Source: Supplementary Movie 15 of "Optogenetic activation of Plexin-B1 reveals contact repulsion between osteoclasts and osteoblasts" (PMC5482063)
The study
The authors build optoPlexin, a light-controlled version of the receptor Plexin-B1, and use it to study how signalling from this receptor affects migrating osteoblast-like cells. It joins the plant photoreceptor Cry2 to the intracellular part of Plexin-B1; blue light is meant to bring it to a membrane anchor (CIB-CAAX) and cluster it.

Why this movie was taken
To follow a signalling protein upstream of RhoA while optoPlexin is activated locally. An MC3T3-E1 mouse osteoblastic cell is imaged by TIRF, which detects fluorescence near the coverslip. Top: mCherry-optoPlexin. Bottom: mVenus-PDZ-RhoGEF (PRG), an activator of RhoA, in the same cell. Pseudocolour shows intensity, from purple (low) to red (high), on scales of 1-8 (top) and 1-5 (bottom). In such experiments 440 nm light is pulsed on a 5 µm circle. The clock runs from -01:40 to 01:40 (min:s), about 10 s per frame; time 0 is presumably the start of illumination. The scale bar is probably 10 µm, as in the matching figure. The arrowhead's meaning is not stated.

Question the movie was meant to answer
Does the distribution of PDZ-RhoGEF near the membrane change when optoPlexin is activated locally and, if so, where and when?

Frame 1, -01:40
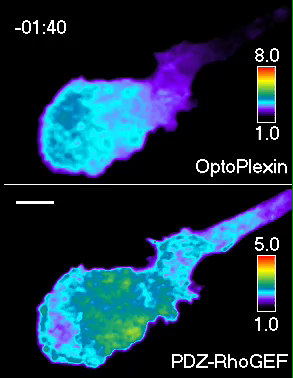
Plexin-B1 is the receptor through which osteoblasts sense Semaphorin 4D, a cue known from other work to come from osteoclasts. Its cytoplasmic tail ends in a motif that binds the PDZ domain of PDZ-RhoGEF. PDZ-RhoGEF loads RhoA with GTP, and RhoA then drives actomyosin contraction through ROCK. OptoPlexin replaces the ligand with light: in the dark its Cry2 module should leave it largely cytosolic, while blue light should make it bind CIB-CAAX at the membrane and cluster within seconds. The experiment asks whether this local clustering is enough to draw the GEF to the same patch of membrane.

The cell is still at its pre-activation baseline. It has a broad, rounded body and a long, thin process, probably its front and trailing tail, though one frame cannot show direction of travel. OptoPlexin is spread diffusely, highest toward the rounded end and fading into the process, with no compact spot of recruitment. PDZ-RhoGEF is already present near the basal membrane but distributed differently: richest in the mid-body and along one flank, lower in the rounded end where optoPlexin is strongest. The two proteins therefore do not visibly colocalise yet. Their opposed patterns also mean that closeness to the glass, which affects TIRF signal, cannot alone explain both.

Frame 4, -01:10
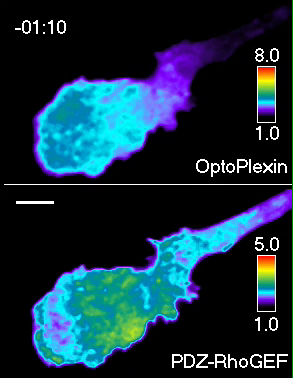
The cell is extending its rounded end, which supports the guess that this is the front. Over 30 s that margin advances a little over 1 µm if the scale bar is 10 µm, while the neck and tail hardly move. Rac- and Arp2/3-driven actin assembly probably pushes it out, as in other crawling cells, though neither is imaged here.

PDZ-RhoGEF keeps its arrangement as the cell advances: the poor zone moves forward with the front, and the GEF-rich mid-body extends into the space behind it. A thin rim at the leading margin also holds some GEF, most clearly at one front corner.

OptoPlexin rises slightly and broadly near the front, without a compact patch. Small spots of lower signal there may be vesicles or organelles excluding a mostly cytosolic protein. PDZ-RhoGEF also rises a little in the mid-body, so the baseline is drifting before illumination. Closer contact with the glass or slight stimulation of Cry2 by imaging light could contribute. Any light response must exceed this drift and be local.

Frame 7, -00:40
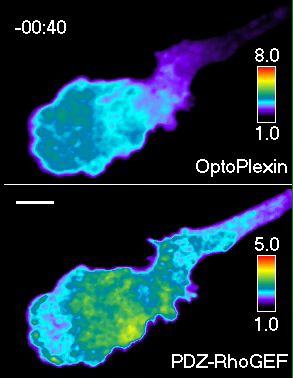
The cell keeps crawling before the light comes on. Its front advances another 1.5 µm or so, slightly faster than before, and the advance is concentrated at the tip, which becomes shallowly lobed. The flanks and neck hold almost still, apart from a slight dip that begins to form just behind one front corner. Patches of PDZ-RhoGEF now sit along this advancing rim, within several of the lobes, and the GEF-poor band remains just behind. OptoPlexin fades at the same margin, as expected of a mostly cytosolic protein where the cell thins. The GEF rim therefore probably reflects its own binding to membrane or cortical actin, independent of optoPlexin.

Both proteins continue their slow, broad rise: optoPlexin across the front, PDZ-RhoGEF in the mid-body, along its rich flank and at the neck. The dim gaps in optoPlexin change shape and position within 10 s, which fits moving organelles or shifting membrane contact. Neither protein forms a focal recruitment patch, so the GEF's uneven distribution is still baseline.

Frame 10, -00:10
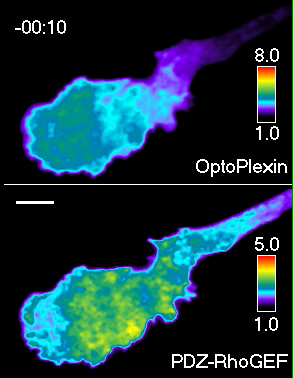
The cell reaches the end of its baseline still polarised and crawling. Its front advances about 2 µm in 30 s, slightly faster than before, while the neck and tail stay put. The flank just behind one front corner draws in a little further, deepening a shallow dip, and a faint low-signal slit crosses the flank between body and neck in both proteins. Small local withdrawals therefore belong to this cell's baseline, and only a larger or faster one would suggest added RhoA-driven contraction.

PDZ-RhoGEF keeps remodelling at this edge without light. Separate patches in neighbouring lobes give way to a curved band along one front corner, while the bright patch at the opposite corner fades. OptoPlexin shows no matching structure, so these patches probably come and go with the GEF's own binding to membrane or cortex as the lobes protrude. The GEF-rich mid-body continues to extend forward and brighten, its strongest spot remains on the same flank, and the poor band behind the rim partly fills in.

OptoPlexin becomes more even across the front as most dim gaps disappear, but it forms no focal cluster. Recruitment would now have to appear as a new, local rise in both proteins, faster than this broad drift.

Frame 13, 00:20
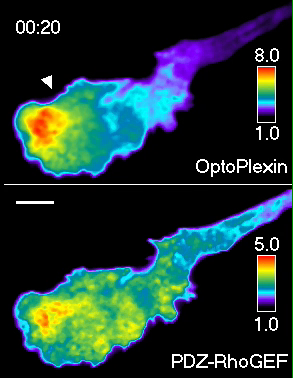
OptoPlexin has now engaged the membrane locally, and PDZ-RhoGEF has gathered with it. From time 0, when the arrowhead appears beside the front, optoPlexin builds a patch that roughly doubles in intensity by 20 s, as expected if Cry2 binds CIB-CAAX and clusters; in other cells such binding takes under 10 s (PMC5309899). PDZ-RhoGEF begins to fill its poor zone in the same 0 s frame and is clearly enriched by 10 s. By 20 s that zone holds the cell's strongest GEF signal, largely matching the optoPlexin peak.

The two rises run together within one 10 s frame, so the movie cannot show which leads. Their overlap fits delivery by the receptor, probably through the PDZ-binding tail. In other work PDZ-RhoGEF binds that tail constitutively (PMC6018527), so some may arrive already attached, although the unlike baseline patterns argue that not all of it was. Closer membrane contact could add to both signals. OptoPlexin also rises in a gradient beyond the patch, probably through diffusion of activated molecules or stray light, while the GEF's mid-body changes little.

The front still advances nearly 2 µm overall, without clear retraction. The slit between body and neck darkens in both proteins, continuing a change that began before the light.

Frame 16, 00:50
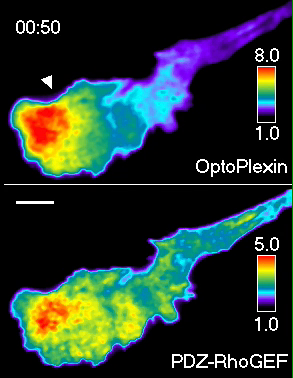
OptoPlexin keeps accumulating and spreading, and PDZ-RhoGEF stays with it in a tighter patch. By 30 s optoPlexin's core reaches the top of the display scale, so further increases there may be hidden. Its dense patch is now about 10 µm across, and its gradient reaches farther along the front and rearward. This fits lateral diffusion of lipid-anchored CIB-CAAX complexes, since Cry2 and its partner take about 5 min to separate in other work (PMC5309899), though scattered light could contribute.

PDZ-RhoGEF also intensifies, but its peak remains within the optoPlexin-rich area, with only a modest rise around it. Stable binding probably requires dense receptor clusters, or the free GEF pool is limited. Both proteins also brighten by about a quarter along a streak in the tail, perhaps because it sits closer to the glass.

The cell's edge now behaves differently from place to place. The front advances about 1 µm, mainly at one corner and more slowly than before, while part of the tip beside it draws back slightly by 50 s. The flank just behind the arrowhead, next to the recruited zone, withdraws about 0.5 µm. RhoA-driven contraction could pull it in, but a nearby dip was already forming before light, so the cause remains unproven.

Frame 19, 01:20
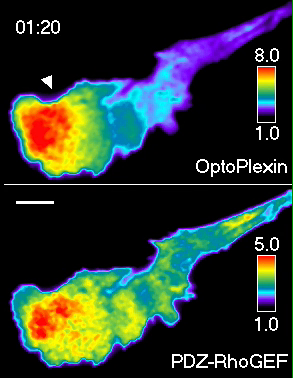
PDZ-RhoGEF stays recruited to the activated front, but it is reorganising there. Its single patch becomes an arc and, by 01:20, two dense foci, one toward the leading tip and one nearer the flank beside the arrowhead. OptoPlexin, meanwhile, forms one broader zone, and its saturated core would hide any matching structure; the GEF foci now touch the top of their own scale too. The foci may reflect uneven receptor clusters, local membrane or cortical binding, or membrane contact.

Around them, PDZ-RhoGEF also rises modestly across the front in small speckles where optoPlexin has spread, while the rear mid-body, where optoPlexin is low, stays almost level. A limited GEF pool shifting toward receptors is possible but barely visible. The tail streak keeps brightening in both proteins, so contact with the glass probably still contributes.

The flank just behind the arrowhead keeps withdrawing, by about another 0.5 µm, so a notch deepens beside the GEF-rich zone. The leading tip stalls and then draws back slightly, by about 0.4 µm after 01:00, while one corner bulges sideways about 1 µm. Withdrawal next to the recruited GEF fits local RhoA-driven contraction, but neither RhoA nor myosin is imaged. Lifting from the glass or ordinary edge fluctuation could look similar.

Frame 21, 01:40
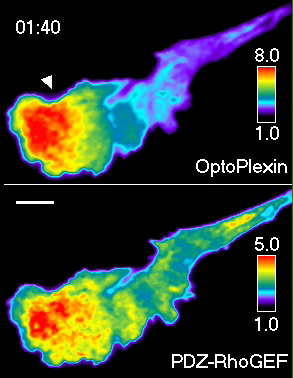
The cell holds PDZ-RhoGEF at the activated front to the end of the movie, so recruitment is sustained rather than a brief pulse. Its two foci persist, flickering in shape and partly rejoining through a bridge of enriched signal, while raised GEF spreads rearward and toward the notched flank. OptoPlexin's dense zone also widens a little, and the two proteins' gains still match closely across the front. Membrane-bound receptor complexes probably spread and keep GEF with them. The neck stays nearly level in both, so it shows no clear drain of either protein toward the front.

The leading tip resumes its advance, by nearly 1 µm, so its brief stall has ended. This lobe is low in PDZ-RhoGEF, whereas the notched flank near one focus stays withdrawn. The slit between body and neck also reaches further inward, meeting a dim spot near its tip. Local contraction fits the notch, but RhoA activity and contraction are not measured, and the slit began before the light.

The movie therefore answers yes: PDZ-RhoGEF redistributes within about 10 s of activation to where optoPlexin accumulates and stays there through 100 s, although direct binding and RhoA activation remain to be shown.

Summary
Plexin-B1 is known to bind PDZ-RhoGEF, which activates RhoA and, through ROCK, actomyosin contraction. OptoPlexin lets light replace the Semaphorin 4D ligand. From -01:40 to -00:10 the cell crawled with gradually increasing speed, its front advancing about 3 µm/min on average. OptoPlexin was diffuse and highest at the front, while PDZ-RhoGEF favoured the mid-body, leaving a poor zone behind a patchy leading rim. Both drifted upward slowly.

From time 0 optoPlexin built a patch at the front, as expected if Cry2 binds CIB-CAAX. PDZ-RhoGEF rose with it in the same frames, was enriched by 10 s, and by 20 s the formerly poor zone held its strongest signal. By 50 s both patches had grown, with optoPlexin spreading more widely. PDZ-RhoGEF then resolved into two main foci by 01:20 and remained enriched at 01:40, spreading rearward across the front. Protrusion slowed to roughly 1.3 µm/min after 20 s, concentrated at one corner, and paused from about 01:00 to 01:20. Meanwhile the flank behind the arrowhead, beside the recruited zone, withdrew by 1 to 1.5 µm.

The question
Yes: PDZ-RhoGEF redistributes toward the locally activated front within about 10 s, and the enrichment grows and lasts to 100 s. The movie answers where and when clearly for this cell. The -01:40 to -00:10 frames show the GEF-poor front and slow drift; 00:00 to 00:20 show the focal rise matching optoPlexin; 00:50 to 01:40 show persistence. In the paper's Movie 10, another cell shows both proteins rising together within one 10 s frame across most of its base, so the pairing is not unique to this cell. Mechanism is answered only partly. The order of arrival is not resolved, and PDZ-RhoGEF may travel already bound, since it binds the Plexin-B1 tail constitutively in other work (PMC6018527). Closer membrane contact could raise both TIRF signals, there is no light-only or PDZ-binding-mutant control here, and the display saturates for optoPlexin from 30 s and for the GEF foci later. GEF activity and RhoA activation are not shown; B-plexins also need ErbB-2 signalling to activate RhoA in other work (PMC4138210), although bringing this GEF's catalytic domain to the membrane is enough to raise RhoA activity (PMC5309899).

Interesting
Before light, PDZ-RhoGEF forms changing patches in the leading rim that optoPlexin lacks (-00:40). The GEF may bind protruding cortex or membrane independently of plexin. I am fairly confident of the pattern, less of the cause. Imaging it with an actin marker and a membrane marker, and testing a mutant lacking its actin-binding region, would help.

One flank changes behind the activated front. Its margin beside the GEF-rich zone withdraws, mostly between 00:20 and 01:20, and a slit between body and neck lengthens from about 4 to 8 µm by 01:40. The withdrawal is clear in both proteins, but a dip nearby and the faint slit were already there at -00:10, so light may have strengthened a change in progress. In the paper's Movie 16, myosin light chain gathers near the lit circle over minutes as the margin there retracts, which fits contraction. A RhoA sensor, a ROCK inhibitor and unactivated controls would separate contraction from lifting and ordinary shape change.

A tail streak brightens by about half in both proteins after 20 s, far from the patch. It may be closer adhesion, or GEF and receptor responding to tension. The rise is clear, its meaning is not. A membrane-only TIRF marker would test for contact, and activating the tail or using no light would test for light dependence.

